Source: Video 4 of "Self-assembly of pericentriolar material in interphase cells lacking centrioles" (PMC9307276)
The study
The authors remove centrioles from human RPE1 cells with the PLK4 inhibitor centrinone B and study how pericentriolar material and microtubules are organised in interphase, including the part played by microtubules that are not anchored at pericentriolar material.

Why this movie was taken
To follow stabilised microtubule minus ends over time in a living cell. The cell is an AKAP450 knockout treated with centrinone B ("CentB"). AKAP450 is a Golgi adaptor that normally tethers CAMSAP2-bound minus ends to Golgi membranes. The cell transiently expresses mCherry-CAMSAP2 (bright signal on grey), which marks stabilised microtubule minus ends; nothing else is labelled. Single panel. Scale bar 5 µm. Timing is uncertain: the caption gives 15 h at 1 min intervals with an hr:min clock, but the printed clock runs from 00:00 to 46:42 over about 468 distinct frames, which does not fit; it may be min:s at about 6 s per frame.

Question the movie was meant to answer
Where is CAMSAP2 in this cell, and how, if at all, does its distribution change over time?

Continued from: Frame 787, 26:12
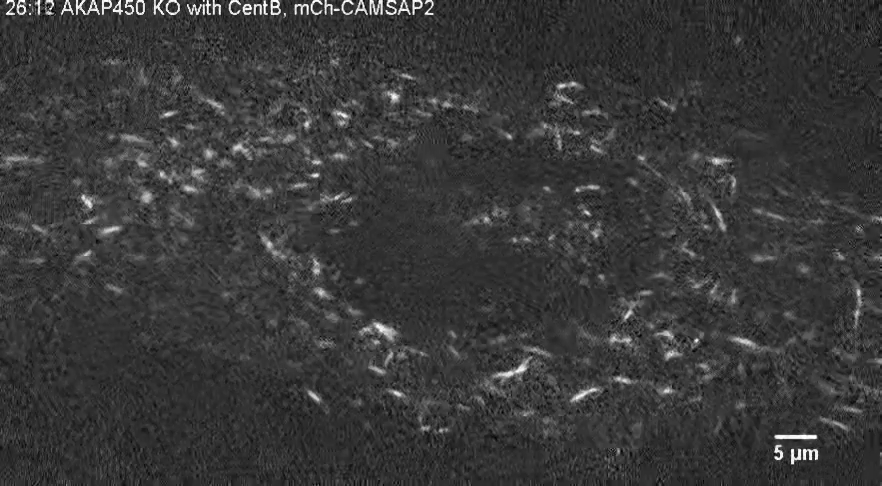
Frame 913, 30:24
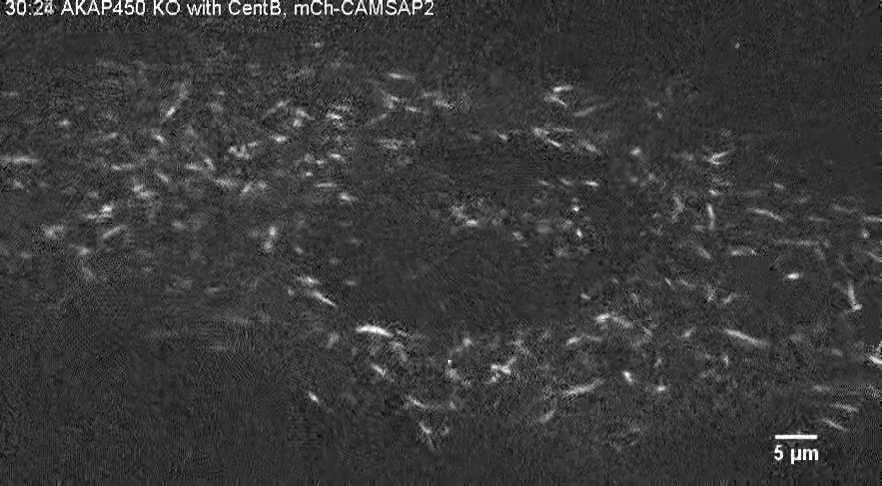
The stabilised minus ends keep turning over their local contacts, and even the longest-lived one below the nucleus now changes form. The CAMSAP2 strand there, left by the closing of the crossed pair, stays straight until about 27:30. It then curls, forks and opens into a branched group about 3 µm across, without moving away. This supports two or more ends aligned side by side that can separate again, rather than one continuous decorated microtubule.

Its neighbour swings upright, extends into an oblique strand of roughly 7 µm, and ends shallow again with a separate piece below, as expected from pivoting and temporary end-to-end alignment.

At the nuclear edge, the small patch flattens into a lasting bright strand about 4 µm long, while on the opposite lower side separate pieces form an arch. At the former focus beside the nucleus, only two short pieces remain, with no compact patch. Over the nuclear region, the group stays drawn out over at least 15 µm and its front creeps farther toward the dense-cytoplasm side, while some spots behind it hardly move. This slow spreading is along the nucleus, not toward a common point.

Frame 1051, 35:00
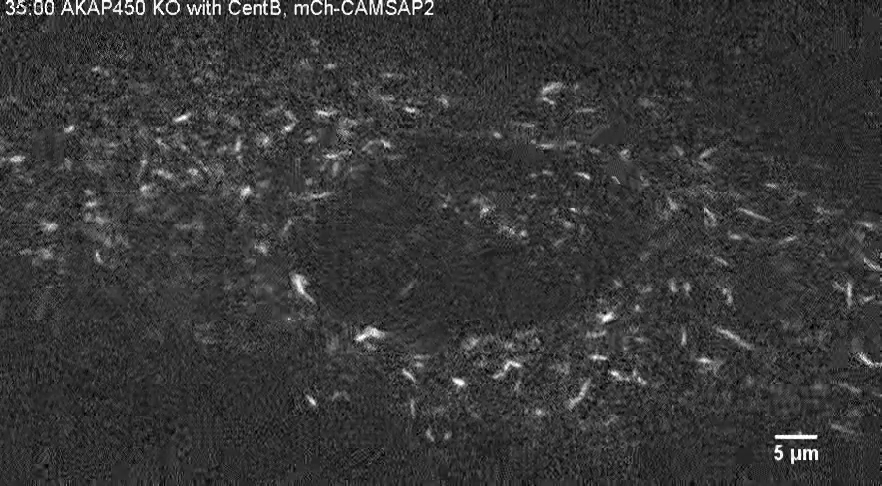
The stabilised minus ends are still not gathering at a centre, but they draw together at two separate places. By about 31:12, two oblique CAMSAP2 stretches at the nuclear edge facing the dense cytoplasm overlap into a bright patch. They splay slightly near 33:20, then close into a steep wedge about 4–5 µm long. Crosslinking or motor-driven sliding could pack them together, but nothing streams in, and partial overlap would also brighten the patch. Over the nuclear region, pieces of the drawn-out group condense from about 33:50 and shift about 5 µm toward the dense-cytoplasm side by the end, leaving other pieces behind. That selective movement favours sliding along the nuclear surface over drift of the whole cell.

The strand farther along the edge stays flat until about 31:54, then arches and ends bent in the same place, as a flexible microtubule or tight bundle would under force. Below the nucleus, the branched group loses and regains arms and ends as one bent, oblique strand. The long strand beside it sheds a small piece near 33:10, then steepens. In the dense cytoplasm, short pieces form a loose V, a small ring and a hook; the V and ring soon lose their outlines. The lone stretch stays put.

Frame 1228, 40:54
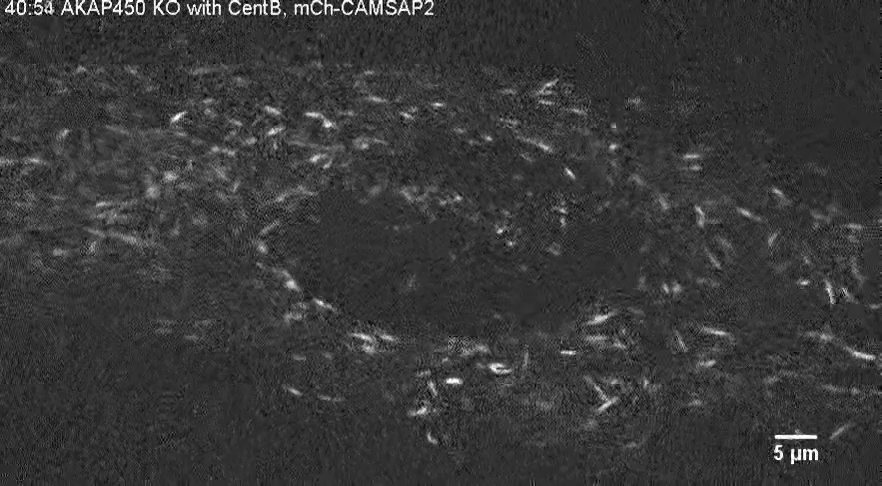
A group of stabilised minus ends now travels across the nuclear region, the clearest directed movement so far, yet it does not end at a centre. The CAMSAP2 pieces form a small star, tightest near 37:54, while the whole group moves about 9–10 µm toward the dense-cytoplasm side; it then draws out into a faint band from about 39:54. If the clock is min:s, it moves at about 2 µm per minute. Pieces behind it and others nearer the upper nuclear edge barely move, which argues against nuclear rotation or drift alone. Motors sliding a few microtubules along the nuclear surface could carry it, though flow of cytoplasm over the nucleus is possible.

The bundle at the nuclear edge nearest the dense cytoplasm opens into separate pieces strung along the boundary, which has itself advanced a few micrometres that way. On the opposite lower edge, a compact patch becomes a hook, then an oblique strand about 4 µm long that lasts. The nuclear surface probably acts as a barrier that aligns these microtubules, although links to the envelope are possible.

Below the nucleus, one strand bows into an arc, kinks sharply near 38:54, then ends as a branched contact, suggesting compression or several aligned ends separating. A stepped strand nearby shortens into a small loop. The dense cytoplasm still holds no compact focus.

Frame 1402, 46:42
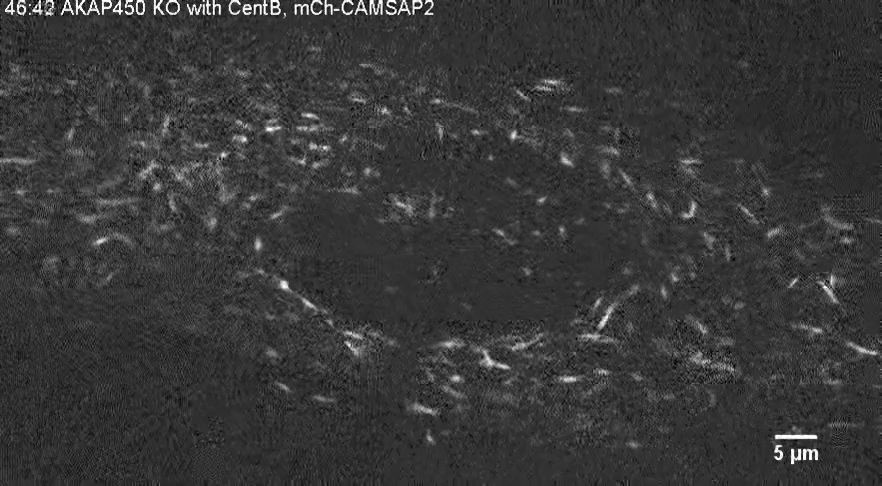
The stabilised minus ends finish the movie dispersed, as they began, but not in quite the same places, with alignment along the nuclear surface now the clearest order. On the side facing the dense cytoplasm, two separate CAMSAP2 pieces join by about 43:48 into a bright spot with a tail. This strand then lengthens along the boundary to roughly 8 µm, almost reaching a forked group below. The spot barely moves, so ends are probably aligning beside a lasting contact or local anchor, not travelling inward; an end-on tilt could also make it compact. The nuclear edge here lies about 6 µm farther toward the dense cytoplasm than at the start, close to the old focus site, where one short bright piece remains.

Over the nuclear region, the group that travelled stops near the dense-cytoplasm side and stays as a loose band of short pieces. On the opposite lower edge, the oblique strand steepens and brightens near 44:46, then gains a fainter extension. Below the nucleus, the small loop opens into a branched contact, while the earlier branched one is lost.

The once dense cytoplasm now holds only scattered stretches, roughly half its early number. Local contacts thus formed and dissolved throughout, without sustained gathering. Weak anchoring by unlabelled pericentriolar material, or a slower gathering, cannot be excluded.

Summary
CAMSAP2 holds and stabilises free microtubule minus ends. In this cell, the Golgi tether is knocked out and centrinone B removes centrioles. At 00:00 the decorated stretches are mostly 1–3 µm long, lie at many angles and are scattered through the cytoplasm, with a denser group beside the nucleus. They then pivot, bend, align and separate locally. Below the nucleus, separate pieces align within a minute into a strand of about 10 µm, reach about 13 µm by 04:06 and come apart by 06:54; a crossed pair closes into a strand by 19:36 and later opens. Beside the nucleus, one group compacts by 12:54, loosens by 14:54, regathers by 17:06 and opens by 22:18; no stream of ends feeds it, and the cytoplasm around it loses half or more of its stretches. Over the nucleus, a loose group present from the start is drawn out, and part of it travels about 10 µm between 35:00 and 40:54. Meanwhile the nucleus shifts about 6 µm and stretches line up along its edge. Local motor forces, crosslinkers and microtubule bending probably drive this turnover. With dispersed minus ends, dynein cargo would probably have no single destination, though no cargo is labelled.

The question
CAMSAP2 marks separate stretches throughout the cytoplasm around the nucleus, with a smaller group over it, and never settles into one centre. Its local arrangement changes continually, but the dispersed layout lasts: half of the bright signal occupies about 16% of the field at the start and 15% at the end. In a companion movie where CAMSAP2 is coupled to a kinesin-14 motor, the same measure falls from 16% to 8% as large foci form, so gathering would have been seen. What does change is the balance between regions: the initial enrichment beside the nucleus weakens between about 10:00 and 22:00, while the share over the nucleus and above it rises. For this cell the movie answers where CAMSAP2 is and that it is not gathered over the recorded time. It answers why only partly: whole microtubules and pericentriolar material are unlabelled, focus may drift, expression is transient, and there is no matched control cell. The clock is most likely min:s, since single contacts last for many clock minutes and the companion CAMSAP2 movie also used 6 s intervals.

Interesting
1. The focus beside the nucleus reforms at one site (12:54, 17:06), and a few ends remain there to the end. Weak anchoring by residual pericentriolar material is possible: in a companion movie of an acentriolar AKAP450 knockout cell, CDK5RAP2 marks many small scattered clusters. Chance crowding is also possible, so confidence is low. Co-imaging pericentrin or γ-tubulin with CAMSAP2, with and without dynein inhibition, would test it.

2. Part of the group over the nucleus moves at about 2 µm per minute, if the clock is min:s, while its neighbours stay. Confidence is high for the movement and low for the cause: motor sliding along the nuclear surface or cytoplasmic flow. Labelling microtubules and the nuclear envelope, then blocking dynein or nuclear envelope links, would test it.

3. The nuclear outline advances about 6 µm toward the initially dense cytoplasm, and ends on its far and upper sides shift about as much, while those below stay. The nucleus may be displacing and aligning minus ends. Confidence is moderate for the shift and low for the cause. A nuclear label with z-stacks would help.

4. Some contacts outlast others: the crossed pair pivots in place for many clock minutes, then closes and reopens. Selective crosslinking could explain this, as could trapping. Confidence is high for persistence and low for crosslinking. Two-colour microtubule imaging, laser cutting and crosslinker depletion would help.

